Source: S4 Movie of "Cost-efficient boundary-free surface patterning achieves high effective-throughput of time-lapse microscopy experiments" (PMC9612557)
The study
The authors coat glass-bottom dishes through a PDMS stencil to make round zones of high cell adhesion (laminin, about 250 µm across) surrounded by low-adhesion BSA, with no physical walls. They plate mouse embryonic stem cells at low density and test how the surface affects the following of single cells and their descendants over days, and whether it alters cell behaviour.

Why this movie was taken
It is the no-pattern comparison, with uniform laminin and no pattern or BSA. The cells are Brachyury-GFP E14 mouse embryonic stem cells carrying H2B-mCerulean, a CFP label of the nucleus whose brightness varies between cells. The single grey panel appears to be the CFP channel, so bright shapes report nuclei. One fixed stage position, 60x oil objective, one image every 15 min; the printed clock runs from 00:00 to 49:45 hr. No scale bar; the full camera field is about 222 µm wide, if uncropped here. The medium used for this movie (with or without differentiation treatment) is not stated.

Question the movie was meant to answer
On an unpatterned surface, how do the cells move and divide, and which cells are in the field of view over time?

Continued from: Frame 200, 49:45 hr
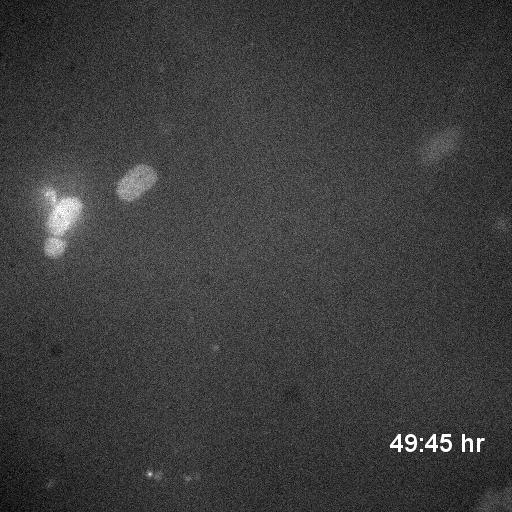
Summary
Mouse embryonic stem cells on uniform laminin behave as loose, changeable groups: adhesion to laminin, probably through integrins, lets each cell crawl, while contacts, probably through E-cadherin, repeatedly gather and release neighbours. A few scattered cells are present at 00:00. The two faint cells divide by 12:30, about 75 min apart, but the bright founder waits until about 21:00-21:30. A trio of small nuclei, probably newborn relatives from divisions at the field edge, is in view by 10:00-10:30, disperses by about 17:00 and regroups by 21:00. A larger labelled cluster then crosses the field boundary and meets the founder's family by 24:30, forming a mixed colony with more than twenty labelled nuclei in view at 31:00. Its cells divide, slide past one another and pull on the rim, and from about 33:00 the colony moves out of view. A free cell divides at 35:45, and at least two rim nuclei very probably do between 37:45 and 38:30. A compact foursome, probably born in those rim divisions, remains by 47:00, then breaks up through a division at 49:00-49:15 and crawling. Only a few nuclei remain at 49:45, so their number reflects migration as well as proliferation.

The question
The movie answers this partly. Cells move individually and collectively, with frequent reversals, and cross the field boundary freely. They divide both inside the colony and alone; the clearest mitoses are the founder's (21:00-21:30), a trio cell's (25:15-25:45), the free cell's (35:00-35:45) and a foursome cell's (49:00-49:15). Membership of the field turns over: sparse cells at 00:00, family plus incoming cluster at 23:00, crowded colony at 31:00, partial exit at 34:45, few survivors at 49:45. Immigration and crowding prevent secure lineages for most cells, and one of the free sisters crosses the field edge at about 46:15-46:30. Without the patterned counterpart, medium details or replicate fields, this movie cannot show what patterning changes, nor measure division rate.

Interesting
1. Rim nuclei stretch to 35-40 µm (if uncropped), and some recoil within 15 min. This suggests soft nuclei loaded by actomyosin or squeezing; in other work, lamin A/C rises as mouse embryonic stem cells differentiate [PMC5237523]. The shape change is well supported, its cause uncertain. Blebbistatin, lamin A/C expression and a membrane label with faster imaging would test it.

2. Cycle timing varies within one field. The founder takes over 21 h to divide while its nucleus more than doubles in area, whereas a trio cell divides about 15 h, and a foursome cell about 11 h, after their probable births. The two faint cells divide about 75 min apart, and correlated cycles between sisters are known in mouse embryonic stem cells [PMC9417417, PMC5833898]. Plating delay, differentiation or inherited timing could explain the founder. Its delay is clear, the other intervals are moderately sure, and one field proves no mechanism. FUCCI reporters with many tracked sister pairs, plus the Brachyury-GFP channel, would help.

3. A plate-like nucleus at the colony tip (36:00) becomes a compact, lobed body by 37:00, lasts more than five hours without daughters, then leaves the field together with a bright crawling cell that has just touched it (42:45-43:45). Mitotic death is moderately likely; dragging or engulfment by that cell fits their joint movement but is unproven. A caspase-3 reporter, tubulin label, membrane marker and reduced illumination would separate death, stalled mitosis, phagocytosis and phototoxicity.

